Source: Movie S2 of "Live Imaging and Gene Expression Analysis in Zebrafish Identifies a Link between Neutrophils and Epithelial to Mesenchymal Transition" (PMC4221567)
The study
The authors express human HRas in scattered cells of the zebrafish epidermis, film the living larvae, and examine the HRas-expressing cells, their gene expression and the innate immune cells around them.

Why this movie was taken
It is part of the basic description of epidermal cells carrying the constitutively active, oncogenic form HRasV12; a companion movie shows cells carrying wild-type HRas as the control. The view is the trunk epidermis of a living, anaesthetised larva at 3.5 days post fertilization. Expression is mosaic, from injected plasmids using the krt4 (epidermal) promoter. Magenta is RFP-tagged HRasV12, so it marks the cells that express it; green is GFP-H2B, which labels nuclei. Single panel, confocal microscope, one image every 10 min for 4 h (25 frames); the printed clock runs from 0 to 240 minutes. No scale bar is visible in the frames supplied.

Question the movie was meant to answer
What do HRasV12-expressing epidermal cells look like, and what, if anything, do they do over four hours?

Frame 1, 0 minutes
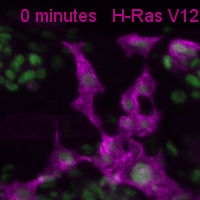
The larval trunk skin is a two-layered epithelium, with a superficial sheet of flat, tightly joined cells over basal keratinocytes attached to the basement membrane. Epidermal cells in such sheets are normally polygonal and stay in contact with their neighbours on all sides, the form that wild-type HRas cells show in the companion movie. Ras relays growth-factor signals only while bound to GTP. The V12 substitution blocks GTP hydrolysis, so HRasV12 keeps effectors such as Raf–ERK and PI3K active, pathways that in other epithelia promote proliferation, loosen junctions and remodel actin. Mosaic expression puts such cells among neighbours without detectable HRasV12, and the movie tests what they do there.

Already, the HRasV12 cells lack the cobblestone form. One is stretched into a spindle with side projections, another extends a thin process beyond its body, and several smaller, rounder cells cluster and touch around an unlabelled gap. Above them lies a triangular top cell, beside another large RFP-positive cell. Below them, a broad cell carries a much larger nucleus, perhaps polyploid or simply of a different layer or more flattened. Nuclei without RFP show that other cells lie nearby; the dark areas probably also hold tissue lacking either marker. The extensions suggest active protrusion, but one frame cannot distinguish crawling from a fixed abnormal shape.

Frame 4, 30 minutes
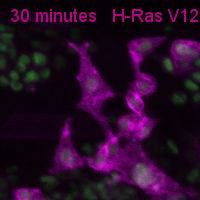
The HRasV12 cells are actively reshaping, so their odd forms are not fixed, but the nuclei show little net travel beyond a small shift shared with nearby nuclei. At the top, one cell first draws in its lower projections, then regrows a lobe that within about 10 minutes becomes a tapered process meeting the rounded cell below. In the small-cell cluster, the thin bridge closing the ring is gone by 10 minutes, and the cells rearrange into a chain. The spindle cell extends its side projection. The spiky cell below it loses its strand to the cell beyond as its upward process thickens.

Extension and withdrawal within tens of minutes fit actin-driven protrusion and actomyosin retraction, probably promoted by Ras signalling through PI3K and Rac, though neither is reported here. Broken strands suggest weak or short-lived contacts between HRasV12 cells; touching outlines do not prove adhesion. Most RFP-negative nuclei keep their arrangement, but so do most HRasV12 nuclei while their cells change outline, so still nuclei cannot show whether the RFP-negative cells also reshape.

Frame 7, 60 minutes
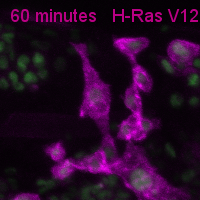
One HRasV12 cell divides, so these cells are still cycling as well as changing shape. The spiky cell withdraws its upward process by 40 minutes, becomes almost spherical by 50, when its H2B signal looks coarse and clumped, and by 60 is two small, touching cells, each with compact H2B-labelled chromatin. This sequence fits mitotic rounding, in which a cell loosens its hold on the substrate and stiffens its actomyosin cortex, followed by cytokinesis; the chromosome movements themselves are not resolved. The neighbouring HRasV12 cell extends a process that meets the rounding cell and stays against one daughter, so contact need not be lost during division. Ras–ERK signalling favours cell-cycle entry, but one mitosis cannot show a rate above normal.

Nuclei now begin to travel as well: the spindle cell's nucleus moves almost one nuclear diameter toward its lower end as its side projection withdraws. The top cell shifts sideways, extending on one side and shortening on the other, beyond the small drift of RFP-negative nuclei. That suggests local crawling.

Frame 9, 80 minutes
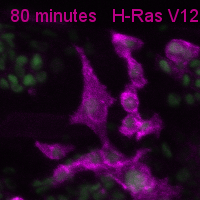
The two daughter cells re-spread and part after division. At 70 minutes they still touch; by 80 the upper one is a tapered spindle free of its sister, while the other stays joined to the neighbouring HRasV12 cells in a continuous strand. Renewed substrate adhesion and actin protrusion normally follow cytokinesis; here they restore an elongated form rather than a polygonal one, and sister contact does not last.

Division is not confined to HRasV12 cells. Near the large RFP-positive cell, an RFP-negative nucleus condenses into a bright bar at 70 minutes, resembling a metaphase plate, and two smaller nuclei flank that place at 80. This is probably a mitosis, so cycling alone cannot be credited to HRasV12.

The spindle cell's nucleus moves farther toward its lower end as its side projection regrows, and the large-nucleus cell withdraws a broad lobe, leaving a thin process. One chain cell rounds up, perhaps before mitosis or simply by retracting.

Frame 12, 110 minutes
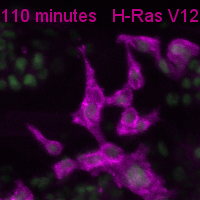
The HRasV12 cells are now exchanging contacts as they crawl. The chain cell that had rounded up polarizes toward the spindle cell, and by 90 minutes the two are bridged where the spindle cell's side projection had pointed. The bridge lasts through 110 minutes, longer than some earlier strands, though stable junctions cannot be inferred from it. This cell re-spreads with a single nucleus, so its rounding was probably retraction rather than mitotic entry.

The top cell shows displacement but no fixed direction. Having slid sideways until 80 minutes, it reverses: its nucleus moves back more than one nuclear width by 110, regaining about the place it held at 30 minutes, while RFP-negative nuclei barely move. Its new front extends a process past one such nucleus toward the large RFP-positive cell, while its link to the cell behind is drawn into a thin tether. This fits actin-driven extension at the front, with adhesion holding the rear.

The upper daughter draws its body into a ball behind one lengthening process, so recovery from division has not restored an epithelial shape. Its sister partly detaches from the strand by 100 minutes and becomes compact, again showing labile contact.

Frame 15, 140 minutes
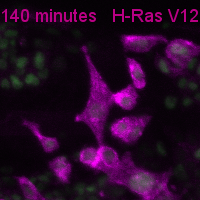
The HRasV12 cells keep renegotiating contacts rather than settling into a sheet. The top cell withdraws its downward process by 120 minutes and parts from the cell behind by 130. It then sends a thinner process along a new path that reaches the large RFP-positive cell by 140. Its nucleus gains no ground after the rear link breaks, so its crawling is intermittent and that tether was not simply what held it back.

The chain cell's bridge to the spindle cell shortens until their edges meet. RFP concentrates on that side, perhaps where HRas-bearing membrane folds or the cell thickens as it contracts. The cell has meanwhile left the pair below, which rounds into one compact mass with two nuclei. Overlap or tight packing is likelier than fusion, which these images cannot establish.

After briefly rejoining the strand, the lower daughter separates again, while its former neighbour rounds up. The upper daughter's body edges toward its process, against the slight tissue drift, suggesting slow crawling.

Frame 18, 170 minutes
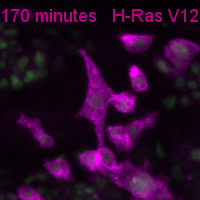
The HRasV12 cells remain separate individuals even where they pack tightly. The compact pair resolves into two cells: RFP sharpens between their nuclei by 160 minutes, probably where two HRas-bearing membranes abut or overlap, and by 170 one cell draws its body into a broad outgoing process while still touching its partner. This strengthens the case against fusion.

The upper daughter's process thickens and its body advances along it, supporting slow crawling by front extension and rear recovery. The top cell instead withdraws its process from the large RFP-positive cell, ending another brief contact.

The spindle cell's nucleus reverses toward its upper end, mostly after 160 minutes, while both cell ends stay nearly in place. Its earlier movement was therefore at least partly nuclear repositioning inside an anchored cell, probably driven by cytoskeletal forces, rather than migration. The chain cell keeps its bridge to it. The RFP concentration there evens out by 160–170 minutes, fitting transient folding or thickening, although the bridge itself is no thinner at 170 than at 140.

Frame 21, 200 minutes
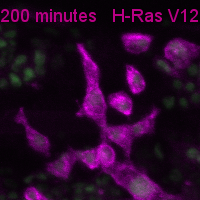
The HRasV12 cells keep swapping partners, and even their longest-lived link is giving way. The chain cell's bridge to the spindle cell, present since 90 minutes, is still broad at 190 but only a faint thread at 200, so it fails within about 10 minutes rather than thinning gradually. By 190 the chain cell has already grown a point on the far side, which suggests that it repolarizes away as the adhesion gives way. The spindle cell withdraws the matching projection, and its nucleus pauses just below mid-cell.

The former compact pair stretches apart into two angular cells joined by a narrower contact. The nearer one meets the spindle cell's lower process and sends another process toward the large-nucleus cell, which is smoothing away its side spikes. The lower daughter and its former neighbour also reconnect, with the lower daughter lobing toward it by 190.

The upper daughter's nucleus advances beyond tissue drift until about 190 minutes, as its body shifts up behind the forked front, further supporting slow crawling. By 200 that advance has stopped and one branch of the fork is lengthening along a new path. No new division is visible.

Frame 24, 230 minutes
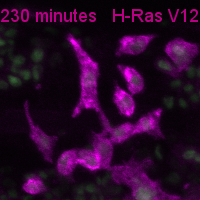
The spindle cell stretches upward while its rear stays anchored, and its nucleus moves forward inside it. Its upper tip advances by about one nuclear diameter and its nucleus by somewhat more, mostly after 220 minutes, while the lower body empties into a narrow tail that still reaches the cell below and the side fork stays put. Neighbouring RFP-negative nuclei shift far less. This fits protrusion at the front, adhesion at the rear, and probably actomyosin contraction moving the nucleus. The last faint thread to the chain cell is gone by 220.

The upper daughter's crawl reverses: its nucleus drops back as the forked front narrows to a thread and the rear lengthens, so its direction does not persist. The nearer cell of the former pair withdraws its process from the large-nucleus cell, whose facing edge spreads into a ragged fan while its nucleus moves away from the strand, unlike the RFP-negative nuclei beside it. The rounded strand cell elongates without dividing.

Among the RFP-negative cells, a nucleus condenses into a bright bar at 210 minutes and two smaller nuclei flank its place by 220, probably another mitosis, again showing that division is not specific to HRasV12.

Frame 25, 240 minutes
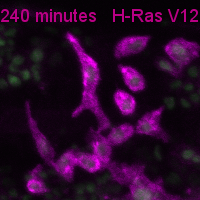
The HRasV12 cells end the movie still remodelling and trading contacts. The former compact pair finally parts, with a gap where its narrow link had been, showing that this contact was temporary and giving further evidence against fusion. The chain cell withdraws its pointed tip and becomes a separate oval, while the cell above it parts from it but keeps a tapered upper end. Meanwhile, the upper daughter's rear end reaches the strand, and the isolated cell beyond it puts out a new lobe.

The spindle cell's nucleus moves farther toward its upper end, well beyond the RFP-negative nuclei. Yet its upper tip barely advances, its side fork stays put and its tail thickens instead of retracting. This step therefore looks like nuclear transport in a still-anchored cell.

Over four hours these cells stay elongated or rounded, protrusive and weakly attached, with short, reversible displacements. Rho-family-driven actin turnover and weakened junctions probably contribute. In the companion movie, wild-type HRas cells remain a polygonal sheet with fixed neighbours, which supports an effect of HRasV12, though with one larva shown for each.

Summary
The larval epidermis is normally a sheet of polygonal keratinocytes held together by junctions. HRasV12 stays GTP-bound and keeps its effectors active, which in other epithelia loosens junctions and remodels actin; in cultured human epithelium it redistributes E-cadherin away from junctions in the lower cells [PMC8514103]. From 0 minutes the HRasV12 cells here are spindle-shaped, branched or rounded, and within 10–30 minutes they extend and withdraw processes, probably by actin assembly and actomyosin contraction. One rounds up by 50 minutes and is two cells by 60; the daughters part by 80 and re-spread without becoming polygonal. Displacements are short and reversible: the top cell slides one way until 80 minutes and is back by 110, and the upper daughter advances about one and a half nuclear widths between 110 and 190, then slips back by 230. Contacts are temporary. The bridge between the chain and spindle cells forms by 90 minutes, stays broad until 190 and is a faint thread by 200, and the packed pair separates by 240. Most RFP-negative nuclei move less and keep their arrangement, although two probable mitoses occur among them, at 70–80 and 210–220 minutes.

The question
The movie answers the descriptive question clearly. HRasV12 cells are elongated, branched or rounded rather than cobblestone-like (0, 140 and 240 minutes). They repeatedly reshape, make and break contacts (140, 200 and 240 minutes), sometimes crawl short distances, and can divide (40–60 minutes). They do not assemble a stable sheet in four hours.

The companion wild-type HRas movie supports a causal role for HRasV12. Its cells are polygonal, with HRas-bright shared borders, and keep the same neighbours for four hours without dividing. After common drift is removed, wild-type nuclei move at most about an eighth of their diameter (median of 13), whereas HRasV12 nuclei move one to two diameters (median of 10). This is one larva for each, and expression level and layer are not matched. RFP-negative cells in the HRasV12 movie reveal only their nuclei, which also shift more than wild-type ones as the tissue deforms, and one labelled division gives no rate. Tissue depth and junctions are not visible, so layer, invasion and true adhesion remain open, as does whether altered shape preceded or followed loss of contact.

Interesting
1. The spindle cell's nucleus makes a round trip of more than two diameters: to the lower end by 100 minutes, still until 160, then back in two steps (160–170 and 210–240), while its side fork stays nearly in place from 80 minutes on. Cytoskeletal forces may move the nucleus independently of crawling. The movement is clear; the mechanism is a guess. Test: image actin and microtubules while inhibiting myosin II, dynein or LINC complexes.

2. One HRasV12 cell keeps a nucleus more than twice as wide as those of the small HRasV12 cells, without dividing, and for much of the movie a small H2B-positive body lies beside it, perhaps a micronucleus. It could be polyploid or enlarged, as mosaic oncogenic Ras cells in larval skin can become [PMC8933407]. It could also be an ordinary superficial cell: wild-type nuclei look nearly as large if both movies share a magnification, which no scale bar confirms. I am sure of the relative size, not the cause. Test: z-stacks, DNA content measurement and layer markers.

3. The sisters born by 60 minutes diverge: the upper becomes an elongated, intermittent crawler while the lower repeatedly rejoins the strand. Contact with neighbours may restrain crawling, but one pair is weak evidence. Test: track many sister pairs with an E-cadherin reporter, and laser-ablate the contacting neighbour.

